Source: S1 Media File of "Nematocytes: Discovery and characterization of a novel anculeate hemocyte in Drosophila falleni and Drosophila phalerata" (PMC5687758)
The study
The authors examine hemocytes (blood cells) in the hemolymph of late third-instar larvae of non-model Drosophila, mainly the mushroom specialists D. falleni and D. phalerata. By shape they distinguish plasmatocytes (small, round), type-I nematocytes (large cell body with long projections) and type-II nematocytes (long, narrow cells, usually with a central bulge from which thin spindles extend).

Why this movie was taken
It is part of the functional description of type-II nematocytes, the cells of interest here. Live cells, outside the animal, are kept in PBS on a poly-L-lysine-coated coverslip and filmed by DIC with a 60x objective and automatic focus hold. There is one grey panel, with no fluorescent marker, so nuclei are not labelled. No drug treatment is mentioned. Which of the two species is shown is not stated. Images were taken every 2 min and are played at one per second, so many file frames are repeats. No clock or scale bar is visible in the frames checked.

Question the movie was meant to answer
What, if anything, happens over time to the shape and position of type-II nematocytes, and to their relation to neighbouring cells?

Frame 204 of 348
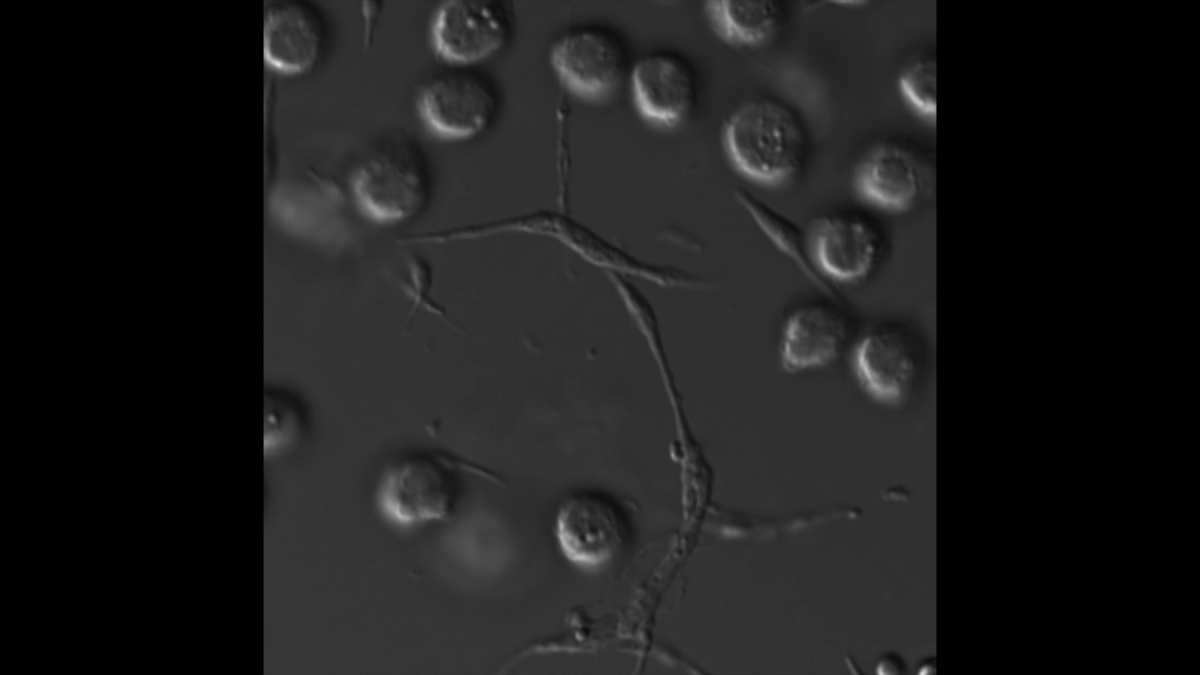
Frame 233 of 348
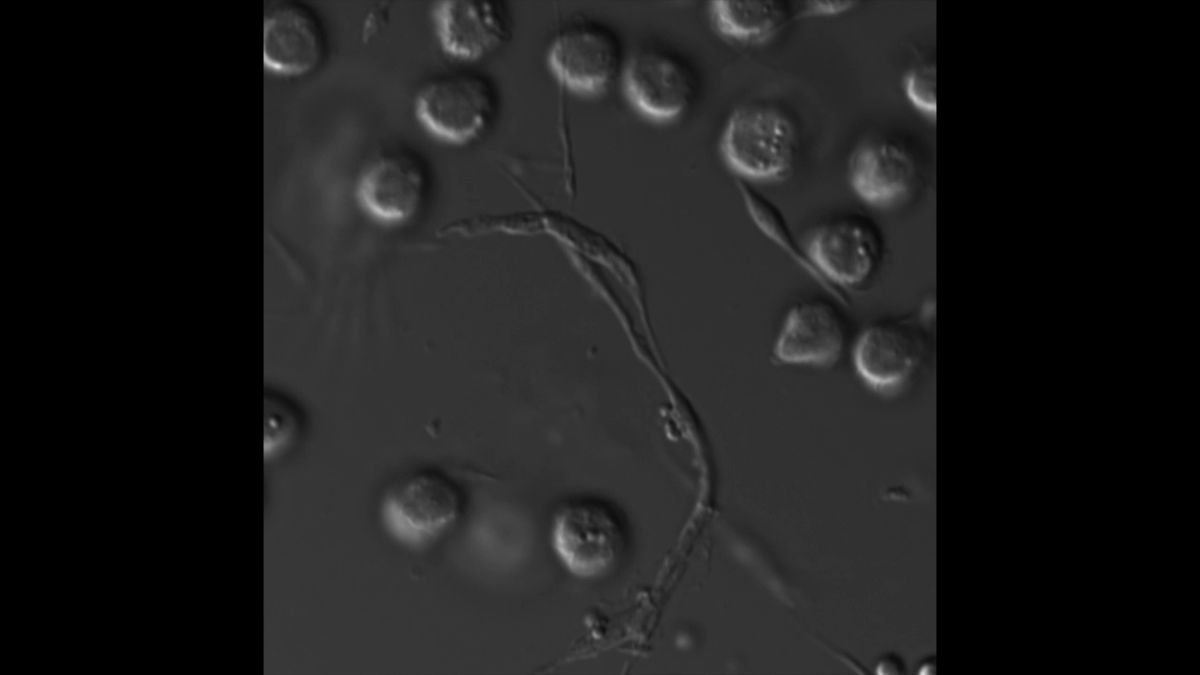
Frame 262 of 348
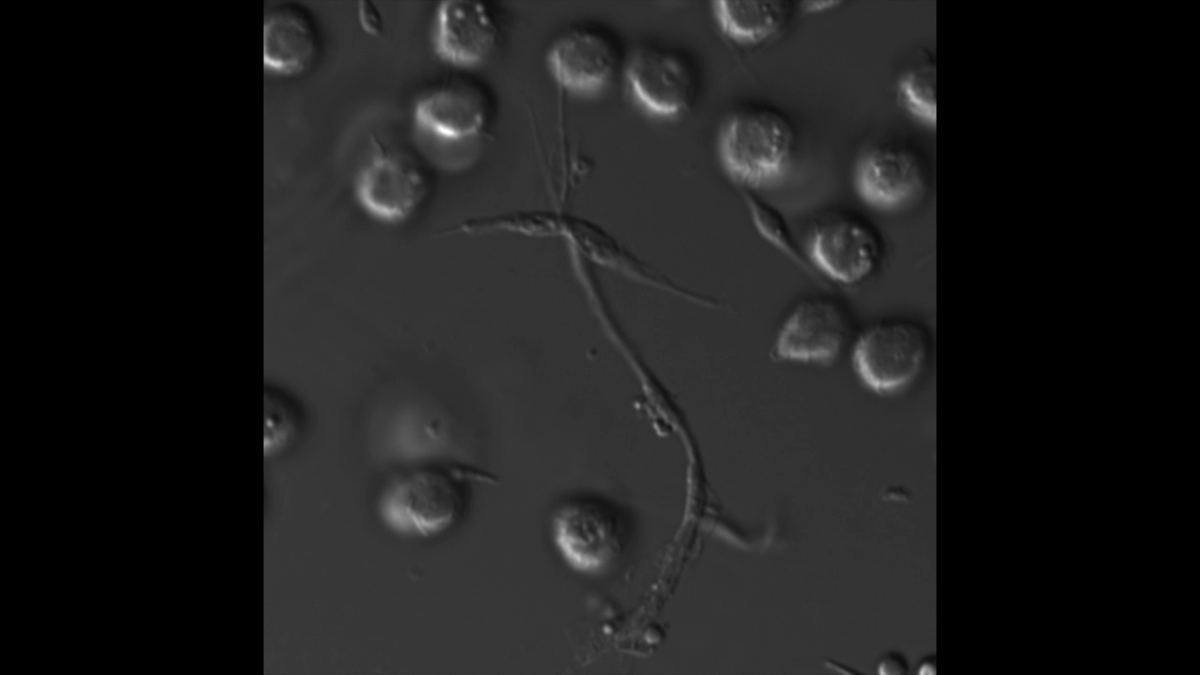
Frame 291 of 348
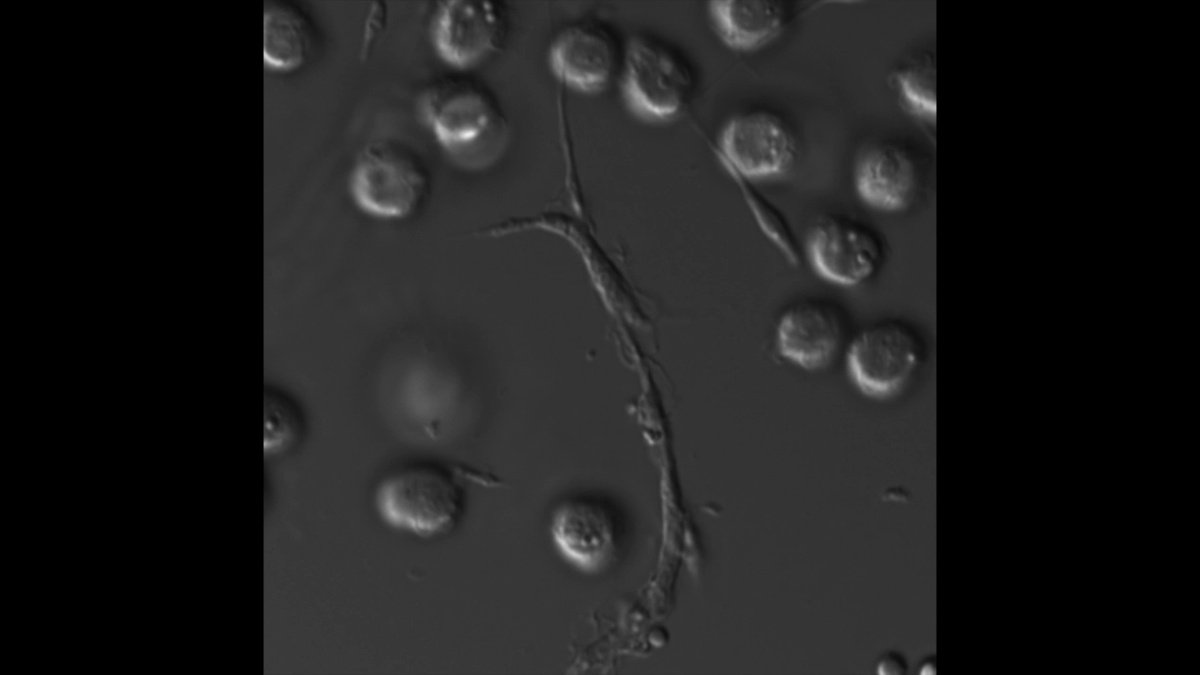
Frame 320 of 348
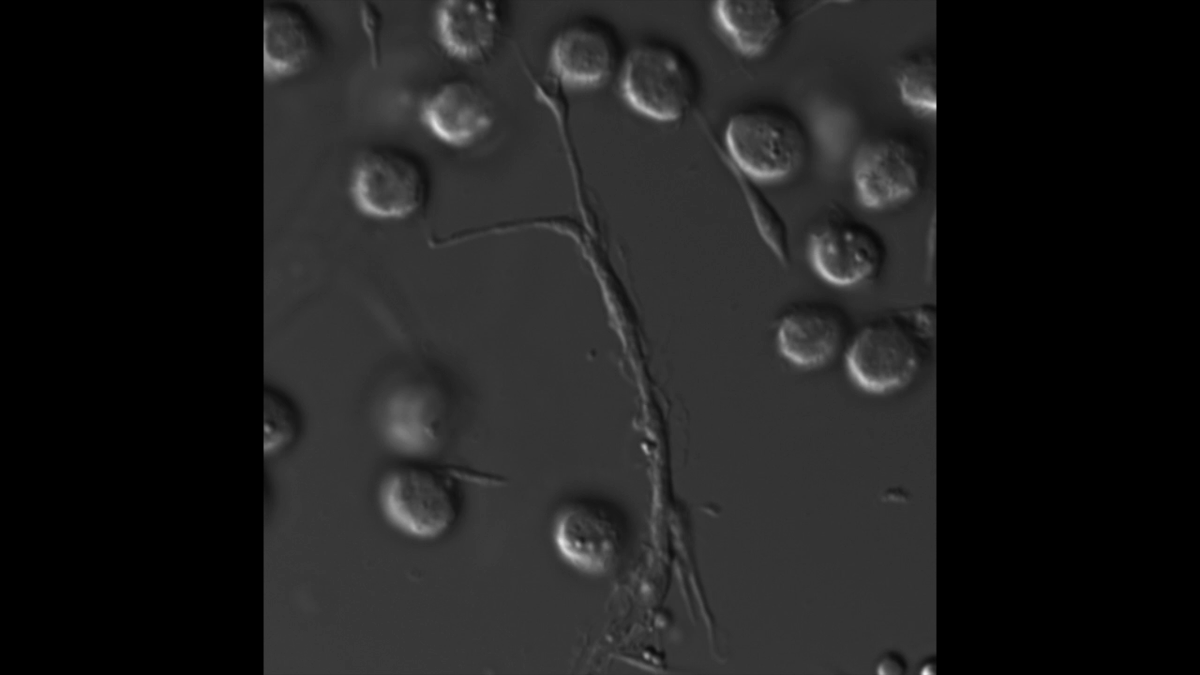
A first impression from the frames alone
Processes appear to attach at one point, swing, then fold down along the same strand, so the bundle may grow by tethered swing-in. Seen: a beaded process leaves the curved cell sideways at 204-217. A blurred spindle at a steeper angle occupies nearly the same base at 233-246, a short hooked one at 262-274, one lying along the strand at 291, and two thin downward processes at 320-331. Higher up, the nematocyte's free arm also swings in (233), out (262) and in again (291-320). Inference: these may be one repeated event in which a cell is caught at a point, pivots, and is laid parallel, rather than several unrelated exchanges with suspended cells as the notes suggest. It would be a way to build a multicellular cable from separate thread-like cells. The main weakness is that identity across 2-minute gaps is not certain, and a different cell could occupy the same base each time.

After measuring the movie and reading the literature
Do thread-like blood cells swing into a cable?
Side threads appear one after another near the same bend of a growing strand of fly blood cells and the last ones lie almost along it, but the five images do not show one tethered thread swinging in, and pictures two minutes apart cannot prove or exclude it.

The decisive tests, cell identity between images and contact in depth, cannot be run: the file holds 12 images at 2-min spacing. No attach-pivot-fold sequence with certain identity was found in 3 movies.

Drosophila nematocytes are thread-like blood cells that join into strands. The first reader proposed that a strand grows when a thread is caught at one point, swings and folds down along it. The objects are real. A side process lies near the strand's lower bend in 5 of 5 images from T14 to T22, and two lie there at T22. Stage drift is 2 px or less.

They do not read simply as one swinging cell. The angle runs -8, 46, 27, 79, then 70 and 63 degrees, and the backward step at T16-T18 exceeds tracing error. One process becomes two. At T14 and T16 the process is blurred (edge slope 2.8 and 2.5, against 7-12 for the strand). A faint line beyond the strand at T16 nearly continues the spindle, which may mean crossing, though it could be a strand fibre.

Some results go against my reading. T18 and T20 are as sharp as in-focus controls, so I withdraw a depth difference there; my first sharpness index failed its control. The base moves with the strand at T18-T22, as attachment would predict. A mixed account, with passing spindles first and one attached stub later, is therefore kept at about 30%.

The shared base also lies beside a speck fixed to the glass, seen before the strand arrives and after it leaves. The strand is 8-13 px from it at T10-T16, 19 px at T18 and 43 px at T20. The large turn of the process falls in that interval, so folding may be passive. This is one coincidence; snagging is inferred, and the straightening itself is within seed error at that step.

The upper arm also swings, between 17 and 45 degrees, at T0-T10 before joining the strand, so swinging alone does not indicate tethering.

An earlier spindle, T4-T10, is a better lead but one case. In 0 of 2 other movies is the full sequence clear, though threads do merge at forks.

The paper prints all 12 images (Fig 6) and reports intertwining and connection; its SEM shows bundles with side threads. Axon zippering is the nearest opened mechanism (PMC5478281). Joining is real and already reported; tethered swing-in is unsupported for frames 204-331, but not excluded.

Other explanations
1. One process caught at a point that pivots and folds, T14-T22: about 10%. For: shared base region, final near-parallel position. Against: angle reversal, one becoming two, T14/T16 out of focus. Not excluded: a flexible cell can swing back, change length and tilt in depth.
2. Mixed: T14 and T16 are unrelated spindles, but the T18 stub is attached and laid along the strand by T20-T22: about 30% (raised from 20%). For: base moves with the strand; T18 and T20 edge slopes in the in-focus range. Against: T22 has two threads, T20 about 60 px; 2-min gap.
3. Pure projection without contact: about 5%. For: blur at T14 and T16. Against: T22 threads are sharp beside the strand.
Earlier lead, 1 case, T4-T10: an in-focus spindle at a Y-junction reads 50, 14, 40, 111 deg (5-95% 49-51, 14-18, 38-41, 109-113) and lies along the granular limb at T10. Its angle also reverses. Its traced lengths (135, 120, 140, 139 px) come from hand-chosen ends, the last leaves the field, so they are not a test of constant length.

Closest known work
PMC5687758 (source, opened in passages): same movie; reports joining into multicellular structures; no attach-pivot-fold in passages read. 
PMC5478281 (opened in passages): nearest mechanism. Mouse olfactory axons bundle by shaft zippering, adhesion against tension. Same: separate thin shafts become parallel from a Y vertex. Differs: neurons, continuous tracking and force measurement; no free arm swinging from a tether in passages read. 
PMC4699001 (search abstract only): short report of axon zippering. 
PMC4479215 (opened in passages): Zaprionus nematocytes, fusiform, lengthen after wounding; no bundling mechanism in passages read. 
PMC10768004 (opened in passages): Z. indianus giant hemocytes, nematocytes and anucleate fragments; vigorously moving elongated cells on video; giant cells by fusion. 
PMC11011451 (opened in passages): mentions networks of elongated cells and anucleate fragments in related species.
Left as new: only an untested ordering (attach, then rotate) in nematocytes.

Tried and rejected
Relative edge sharpness: rejected as a focus test because the early in-focus spindles score 0.12-0.165, as low as the T14-T20 processes (0.14-0.17). Fine/coarse texture ratio: rejected, a known blurred cell scores 0.358, above most in-focus ones. Edge slope ranks the control cells correctly but depends on contrast. 
Bulge straightening at T18-T20: weakened, seed ranges overlap; the gap to the speck is robust. 
Stage drift: rejected, debris moves 2 px or less; whole-frame correlation up to 4.6 px follows moving cells. 
Speck template at T12-T18: inconclusive. 
Twin beads as identity mark: 0.44-0.69, unusable. 
T16 spindle and lower-right filament as one cell: 13.6 px offset, signal falls in the gap; left open. 
No chance level was computed for the T16 alignment.

